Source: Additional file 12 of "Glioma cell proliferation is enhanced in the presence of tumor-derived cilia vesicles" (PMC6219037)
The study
The authors made patient-derived human glioblastoma cell lines whose primary cilia are stably tagged with a fluorescent protein, to follow cilia and ciliated cells in live, proliferating cultures and ask how cilia relate to tumour cell growth.

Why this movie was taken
It is one of a set of time-lapse recordings describing tagged cilia in living cells. The cells are clone D4 of line L0, carrying Arl13b:GFP (mouse Arl13b, a ciliary membrane-associated GTPase, fused to GFP; green, marks cilia). Nuclei are labelled with the DNA dye DRAQ5, presumably the red channel, although the colour is not stated. Adherent cells on glass were kept at 37 °C and 5% CO2 and filmed by widefield epifluorescence with a 40× air objective; exposures were 300 ms (EGFP) and 20 ms (DRAQ5). Single panel, no printed clock. Scale bar 5 µm.

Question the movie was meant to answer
How do the primary cilia of live glioblastoma cells behave over many hours, in shape, length, position and integrity?

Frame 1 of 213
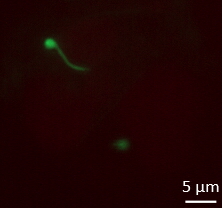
A glioblastoma cell here carries a primary cilium, a single non-motile antenna built on a basal body derived from the mother centriole. Microtubule doublets form its core, and intraflagellar transport carries cargo out and back to maintain its length. A specialised membrane enriched in Arl13b surrounds the core. This small GTPase helps organise ciliary trafficking and Hedgehog signalling, so Arl13b:GFP reports the ciliary membrane rather than the microtubules. Proliferating cells usually disassemble their cilia around division, and cilia can also shed membrane from their tips. The recording asks whether these tumour cilia hold their shape, length, position and integrity over many hours.

At the start, one cilium is already fully extended: a smoothly bent shaft about 7 µm long, ending in a bright swelling about 1.6 µm across. The swelling is probably a distal bulb where membrane and Arl13b have accumulated. In other glioma cells, raising ARL13B:GFP lengthens cilia (PMC10571910), so the tag may contribute. With no basal-body marker, which end is anchored remains unproven. A second, blurred Arl13b-positive body lies about 15 µm away, perhaps a neighbour's cilium seen end-on or out of focus, or a detached fragment. DRAQ5 nuclei are barely above background in this frame, too faint to assign either structure to a cell or cell-cycle stage.

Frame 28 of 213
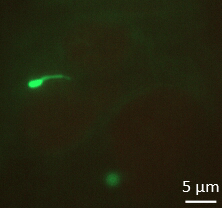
The cilium stays intact but keeps bending and shortens, while its swollen end loads up with Arl13b:GFP. The bulb swings, rounds up and stretches, and the shaft changes from curved to nearly straight to S-shaped, yet the thin end moves much less. This favours the thin end as the anchored base and the bulb as the free tip. Because primary cilia are non-motile, the bending is probably passive, driven by flow, neighbouring membrane or cytoskeletal pulling on the basal body.

Overall projected length rises to about 9 µm, then falls to about 6 µm as the bulb brightens. Ciliary membrane may be moving tipward, perhaps through unbalanced intraflagellar transport, but tilt and better focus could mimic both changes.

The second body shows a short tail attached to a bright head for about the first hour (to frame 13), so it is probably another bulb-tipped cilium seen steeply; then it rounds up and blurs. The faint DRAQ5 nuclei move less than 2 µm and in different directions while both cilia shift by several micrometres, so stage drift alone is an unlikely cause. The first cilium lies over a cell with a lobed nucleus, and a thin line of membrane signal separates that cell from the neighbour holding the second cilium.

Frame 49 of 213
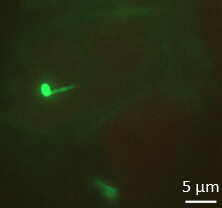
The cilium keeps its whole membrane and its loaded bulb, while the bulb swivels on a flexible neck. It points to one side of the shaft, swings several micrometres to the other, and is folded back again by the current frame. Such sharp kinks suggest that the bulb is mainly swollen membrane beyond the stiff axoneme, although a curled axoneme inside could look similar. The thin end wanders less, about 2 µm, consistent with a basal anchor. Its cell is rearranging beneath it: two lobes of the DRAQ5 nucleus shift 3-4 µm in different directions, as if the nucleus were turning, while the neighbour's nucleus moves only about 1 µm.

The visible shaft shrinks from about 4.6 to 2 µm, then returns to nearly 4 µm within several frames. Tilt explains this reversal more simply than disassembly and regrowth, so the shortening I reported earlier may also have been largely projection. No membrane visibly pinches off.

The second body turns from a blurred disc into a tapered, roughly 5 µm structure, strengthening the case for a bulb-tipped cilium that was seen nearly end-on. Bulbs on both suggest a shared tendency of this clone, perhaps promoted by excess Arl13b.

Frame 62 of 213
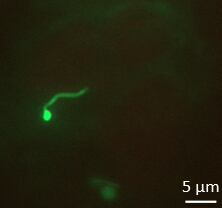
The cilium unfolds to about twice its visible shaft length while staying continuous with its bulb. The shaft holds near 4 µm through frame 55, then reads about 7.5 µm by frame 58, with both ends moving outward. At the captioned 5 min interval, 3 µm in about 15 min looks fast for axoneme regrowth, so the shaft has probably rotated into the focal plane or paid out from a coil inside the bulb. The bulb is smaller by frame 62, which fits unspooling or a return of membrane to the shaft, though rotation could also shrink its outline.

The thin end then stays put while the bulb swings nearly 3 µm and kinks the shaft, again fitting a basal anchor. Because bends now form along the shaft too, flexibility is not confined to the neck, as I implied earlier.

The second cilium resolves into a faint, roughly 4 µm filament reaching past its bulb, probably because the bulb is folded back beside it. Neither cilium visibly sheds membrane.

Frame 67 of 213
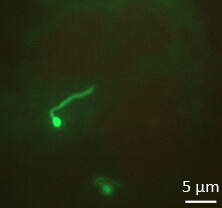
The cilium keeps flexing while holding its length and its bulb, behaving like a compliant tether rather than an antenna being resorbed. Bends appear mid-shaft, flatten out and re-form. The tip-side hook nearly disappears against the bulb at frame 64, when the shaft reads shortest (about 7 µm), then shows again as it reads 9-10 µm. The bulb does not steadily shrink as the shaft lengthens, so folding and tilt explain these swings better than regrowth or the unspooling I suggested earlier.

The second cilium now resolves as a hairpin about 6 µm long, confirming that its bulb is folded back beside the shaft. This hook persists, so it may be a set curvature or a tip held against cell membrane. In other primary cilia many doublets end before the tip, leaving fewer microtubules there; a thinner distal axoneme would probably let both cilia hook near their bulbs.

Neither cilium visibly severs or releases its bulb.

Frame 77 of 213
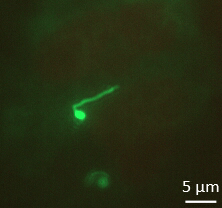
The first cilium is being carried bodily sideways while its tip keeps swivelling. Its thin end moves nearly 4 µm over the interval, mostly by frame 72, and the bulb ends up displaced by about as much. The second cilium shifts only a little over 1 µm in a different direction, so stage drift cannot explain the movement. The DRAQ5 nuclei of both cells stay within about half a micrometre, so the whole cell has not moved either. The likeliest cause is the centrosome being repositioned beneath the membrane, dragging the basal body past its own nucleus; in other cells actomyosin activity is thought to move basal bodies (PMC7105448).

The visible shaft stays around 7-10 µm, with no progressive shortening. The bulb lines up with the shaft, swings outward and tucks underneath again, confirming a reversible distal hinge. Faint Arl13b-positive loops flicker beside it, perhaps membrane or optical halo; nothing visibly detaches.

The second cilium's hairpin gives way to a blurred arch that now seems to join its bulb from the opposite side. This weakens my earlier idea of a set curvature, although tilt and defocus contribute.

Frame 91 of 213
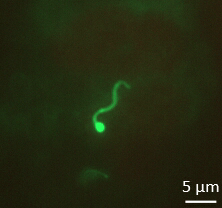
The cilium now unfolds along most of its length, and its bulb may not be the simple end-cap I took it for. Around frame 84 a thin Arl13b-positive process, about 2 µm long, projects from the bulb's far side, and it is gone by frame 86. It could be distal axoneme slipping out of a fold or a membrane tubule drawn from the bulb. No fragment is seen leaving.

The visible shaft then rises from about 9 to 13-14 µm by frame 89 and falls back to about 11 µm, probably too fast for axoneme growth and loss. Its new bend bulges near the thin end, which itself shifts only about 2 µm, as expected if slack buckles against an anchored base. The bulb looks smaller at frame 89, so uncoiling, which I had discounted, is again plausible beside tilt.

The second cilium's bulb is no longer resolved; only a faint arc and blur remain, so defocus and bulb loss cannot be separated.

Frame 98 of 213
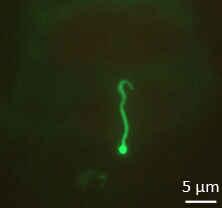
The cilium swings around its anchored end while keeping its length, so this is pivoting and flexing of an intact antenna rather than growth or resorption. The bulb sweeps about 5 µm, while the thin end stays within about 1 µm, strengthening the case for a basal anchor there. The visible shaft stays near 13 µm from frame 92 on, whether straight, kinked or S-shaped, so the 9-14 µm swings reported earlier probably reflect mostly tilt and folding.

The distal hook opens by frame 93 and smaller bends re-form later, whereas a sharp bend persists about 2-3 µm from the thin end. That dimmer proximal stretch may lie in a ciliary pocket, a membrane sheath around the base of many cilia, with the bend where the shaft emerges. Bright spots at the crease probably mark shaft seen end-on, though local Arl13b enrichment is possible.

The second cilium stays in place as a clearer arch. A faint Arl13b-positive spot appears beside it at frame 95 and is still there at 98, but nothing shows it was shed.

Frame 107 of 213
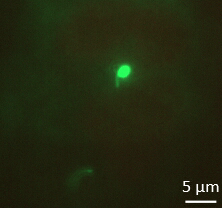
The cilium has drawn its bulb about 12 µm back toward its base, leaving only about 2 µm of shaft visible, its shortest so far. The thin end shifts only about 2.5 µm, so the basal-anchor reading strengthens. Shortening is not steady: a shaft still near 13 µm at frame 99 reads about 7 µm at 101, extends again to about 10 µm by 104, then collapses by 107.

The bulb becomes larger and brighter as the shaft disappears, and a faint arc lies beside it at frame 107. The axoneme has probably folded or coiled into the bulb, or the cilium now points along the viewing axis and superimposes its light. True resorption, with membrane pooling at the tip, remains possible, but the rebound argues against it so far.

The proximal hook flips to the opposite side, weakening my fixed ciliary-pocket bend. The second cilium shifts about 2 µm in the same direction as this base, but both DRAQ5 nuclei stay within about 0.7 µm, so stage drift or whole-cell movement explains little; the two bases probably moved independently. No fragment visibly leaves.

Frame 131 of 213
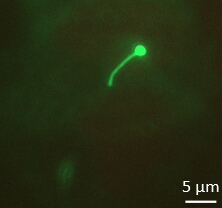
The cilium re-extends from its collapsed state, so the collapse at frame 107 was at least partly folding or tilt rather than completed resorption. Its shaft reads about 3 µm at frame 111 and 6 µm by 119, dips to 5 µm at 123, then reaches about 6.5 µm now. The thin end stays within roughly 2 µm while the bulb moves outward, again fitting a basal anchor.

The bulb narrows and rounds from over 2 µm to about 1.8 µm as the shaft lengthens, consistent with uncoiling or membrane returning to the shaft. The shaft still shows only half its earlier 13 µm, however, so genuine partial shortening remains possible, as does length hidden by tilt or inside the bulb.

The proximal stretch, dim until frame 120, brightens within a single frame at 121, further weakening my ciliary-pocket idea. So abrupt a change points to better focus, or the shaft lying flatter, rather than Arl13b flowing back. The second cilium blurs from an arch into a streak, so its integrity cannot be judged. Nothing visibly detaches.

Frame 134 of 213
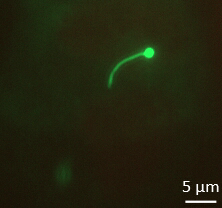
The cilium pays out more shaft and then relaxes into a smooth arc, as expected of an intact, springy axoneme. Almost all the gain comes in one step, from about 6.5 to 8.5 µm between frames 131 and 132, and the length then holds. At the captioned 5 min interval this is probably too fast for tubulin addition at the tip, so hidden shaft has more likely uncoiled or tilted into view.

At frame 132 the bulb is drawn into a teardrop beside a kinked neck. By frame 133 the kink is gone and the bulb is rounder and slightly smaller, about 1.65 µm. This suggests tension at the neck and perhaps membrane passing from bulb to shaft, though the saturated signal makes such a small size change uncertain.

The thin end stays within about 0.7 µm while the bulb moves about 1.5 µm, still fitting a basal anchor. The second cilium remains an unresolved blur, and nothing visibly detaches.

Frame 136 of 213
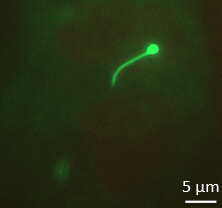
The cilium keeps its length while the bulb pivots at its neck, so this is hinging of an intact antenna rather than growth or resorption. By frame 135 the bulb has swung about 1.3 µm to hang off one side of the shaft. By 136 it has swung back about 1.9 µm, and the distal shaft straightens while the curve tightens near the base. The thin end shifts only about 0.7 µm in total, again fitting a basal anchor, and visible shaft stays near 8 µm.

The bulb is round at 135, then tapers into the shaft at 136, as expected if soft ciliary membrane is pulled along the shaft's axis; oblique viewing could also taper it. Its outline regains about 1.8-2 µm without matching shaft loss, weakening my suggestion that its slight shrinkage at frame 133 meant membrane passing into the shaft. The second cilium stays unresolved, and nothing visibly detaches.

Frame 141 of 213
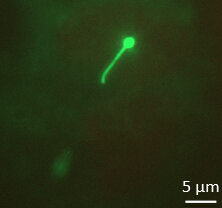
The cilium straightens and swings round as one piece, its loaded bulb still attached. The long curve of frame 136 flattens until only a hook of about 1 µm remains at the thin end. The bulb travels about 4 µm and the thin end only about 1.6 µm in roughly the same direction, largest in the last step, when the second cilium barely moves. A basal body carried by its cell, with the flexible shaft swinging around it, explains this better than stage drift.

At the neck, the bulb is a teardrop in line with the shaft at frame 137, then rounds up and hangs to one side by 139-140, then realigns. This quick return fits a soft membrane sac responding to local pull.

Visible shaft falls unevenly from about 8 to 6.5-7 µm without clear bulb enlargement, so tilt or hidden folding is likelier than resorption, though slight shortening cannot be excluded. The second cilium regains a faint tapered tail, again suggesting a bulb-tipped cilium seen out of focus. Nothing visibly detaches.

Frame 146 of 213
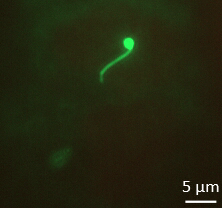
The cilium flexes without losing its bulb or steadily changing length, so the slight shortening suggested earlier has not continued. Visible shaft fluctuates between about 6.5 and 8 µm, too erratically to indicate progressive resorption. The bulb swings about 1.5 µm outward at frame 144, tapering in line with the neck, then swings back; by 146 it sits to one side on an S-shaped shaft, again fitting a soft membrane sac on a flexible neck.

The thin end is not fixed: it moves about 1 µm at frame 142, slightly more than the bulb in that step, then largely returns by 145. A basal body shifting with its cell could do this.

The hook there persists and sharpens, and it loses Arl13b:GFP signal: the last 1-1.5 µm falls to about half by frame 143 and stays low, while the shaft beyond fades only slightly. The base may be losing Arl13b, or a membrane pocket may hold this stretch at another angle; a similar dimming cleared abruptly at frame 121, so tilt or focus remains possible. The second cilium's tail becomes a rounder blur, leaving its shape unresolved. Nothing visibly detaches.

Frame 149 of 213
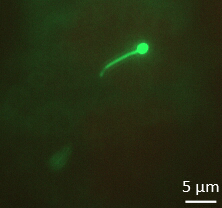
The cilium opens its distal hinge, then settles, with the bulb still attached and no sign of resorption. The bulb swings from one side of the neck into line with the shaft, moving about 1.6 µm by frame 147 and 1 µm more by 148, then stops. It changes from a pear shape to nearly round as the neck unbends, again fitting soft membrane that relaxes when the kink is released. Visible shaft stays near 7 µm and the bulb near 1.8 µm, so nothing suggests membrane passing between them.

The thin end shifts about 1 µm, mostly at frame 148, probably as its basal body is carried along. Its hook opens but the last 1.5 µm stays dimmer, now with a sharp boundary at the bend. That favours a stretch held in a ciliary pocket, though dipping out of focus could look the same; it is probably too long to be just the transition zone.

The second cilium stays in place with a blurred, tapered outline. Nothing visibly detaches.

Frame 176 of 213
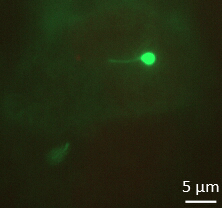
The cilium is redistributing its Arl13b: the shaft dims from the thin end toward the bulb while the bulb stays attached and loads up. The dim stretch lengthens from 1.5-2 µm at frame 149 to about 2.5 µm at 158, jumps to about 3.5 µm between 159 and 161, and reaches the bulb by about 165. The shaft it leaves behind carries less than half its earlier signal but does not vanish. The bulb has grown from about 1.9 to 2.1-2.3 µm. At frames 154-164 a thick, bright neck tapers into the bulb, suggesting that Arl13b-rich membrane, perhaps with coiling axoneme, is drawn into it.

Bleaching or defocus explains this poorly: the boundary moves along the shaft, which stays thin and sharp, the dimming lasts, unlike the earlier spell that cleared at frame 121, and the second cilium does not fade in step. The moving boundary argues against my fixed ciliary-pocket reading.

Visible shaft falls from 7 to 3.5-4 µm, then reads 5 µm, so what remains may be Arl13b-depleted axoneme or a stretched membrane tether. The second cilium's filament sharpens. No release is visible.

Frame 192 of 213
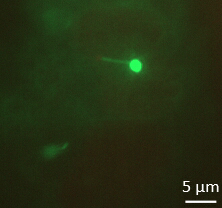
The cilium has nearly stopped emptying: its bulb keeps the bulk of the Arl13b:GFP, and a faint but continuous shaft still tethers it. Visible shaft swings between about 4 and 6 µm with no trend, dipping at frames 182-183 and again near 187 and 189, and reads about 4.5-5 µm now. The dips come as the bulb swings nearer the base, so tilt or folding probably accounts for them, and progressive resorption is not supported.

At frame 187 the bulb briefly stretches along the shaft axis, pushing out a blunt distal process nearly 1 µm long. By 189 it is round again, about 2 µm, with only a faint spike. A folded distal axoneme or membrane bud may have turned into view; no fragment appears, so shedding is unsupported.

The thin end shifts about 1 µm and the bulb over 2 µm, again fitting a basal anchor. The DRAQ5-channel speck now beside that end began 5 µm away, so it does not mark the basal body. The second cilium keeps a short, kinked filament.

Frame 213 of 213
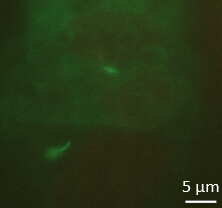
The cilium loses its Arl13b-loaded bulb, leaving a short stub behind. A thin shaft still joins them at frame 193. At 194 a gap of about 1.3 µm opens, nearly closes at 195-197, reopens by 198, and widens to 3-5 µm by 205-206 as the bulb elongates to about 2.5 µm. For this hour the bulb stays within about 10 µm of the stub, so an invisibly thin tether probably still held it; a faint streak points from the stub toward it at 206-207. At 207 the bulb appears about 6 µm farther away and blurred, and by 208 it is gone. That sudden jump fits release into the medium, though nothing shows where it went.

The 2-3 µm stub stays within about 2 µm of its place, the strongest evidence yet that the thin end is the base. Emptying of the shaft into the bulb now looks like a prelude to scission. In other cells, release of ciliary tips has been reported as a first step of cilium loss (PMC6699714); here no nucleus condenses or divides by the end, and actin is not marked.

The stub brightens slightly by 213, through refocusing or Arl13b re-entry. The second cilium, in the neighbouring cell, keeps its filament, so the loss is not culture-wide.

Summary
Times assume the captioned 5 min interval; the file seems to be a trimmed recording. A glioblastoma cell with a lobed nucleus holds a primary cilium: a basal body anchors a microtubule axoneme, and intraflagellar transport supplies it within an Arl13b-rich membrane. From the start, this cilium carries a bulb about 1.6 µm wide, soon about 2 µm, probably swollen distal membrane. For about 12 h (frames 1-149) the shaft bends, hinges near the bulb and changes visible length reversibly, from about 7 µm at the start to about 13 µm at frame 89 (7.3 h), 2 µm at frame 107 (8.8 h) and 6.5 µm at frame 131 (10.8 h). The bulb tends to be smaller when the shaft is longer, so tilt, folding or coiling into the bulb probably explain most of this. The thin end usually moves less than the bulb, as an anchored base would.

From about frame 143 (11.8 h) the shaft dims at its base, and the dim front reaches the bulb by about frame 165 (13.7 h) while the bulb enlarges. A gap first opens at frame 194 (16.1 h), closes and reopens; the bulb stays close until 206, jumps away at 207 (17.2 h) and is gone by 208. A 2-3 µm stub remains. The second, blurrier cilium, in the neighbouring cell, persists.

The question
The movie answers this partly. It is clearest on integrity: one cilium stays continuous for about 16 h, then loses its bulb-bearing distal part (frames 194-208) while its proximal stub persists to frame 213. Its shape is highly flexible (frames 67, 131 and 146). Its base shifts by several micrometres, at least once (frames 67-72) without its nucleus moving. Length is poorly answered, because a single widefield plane cannot separate growth or resorption from tilt, coiling or Arl13b loss; the swings around frames 89-131 show this. The moment the tether broke, and the bulb's fate, remain unresolved. DRAQ5 shows no mitosis in either cell, but not the interphase stage, so with one well-resolved cilium the movie cannot show how common this is or link it to proliferation.

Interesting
1. Arl13b signal falls along the shaft as a front moving from base to tip before separation (frames 143-165). This could mean tipward membrane flow or failed retrieval that primes scission. I am fairly sure of the redistribution, although an earlier dim spell that cleared in one frame (121) shows that focus can mimic part of it; the cause is unknown. Test: co-image an axoneme marker, a second membrane marker and IFT88, photobleach the shaft, and inhibit actin.

2. The shaft bends sharply, and several micrometres disappear and return within about 15-40 min (frames 99-107, 58). The axoneme may be unusually compliant, or coil inside the bulb. Flexibility is well supported; coiling is a guess. Test: fast 3D imaging with tubulin labelling, then correlative electron tomography.

3. The bulb stays near its stub for an hour after a gap appears (frames 194-206), then leaves within one or two frames. An invisible membrane tether may outlast the axoneme or its Arl13b. Confidence is moderate, because membrane or matrix could also hold a freed bulb in place. Test: a bright general membrane dye with faster imaging, an axoneme marker, and correlative electron microscopy of the gap.

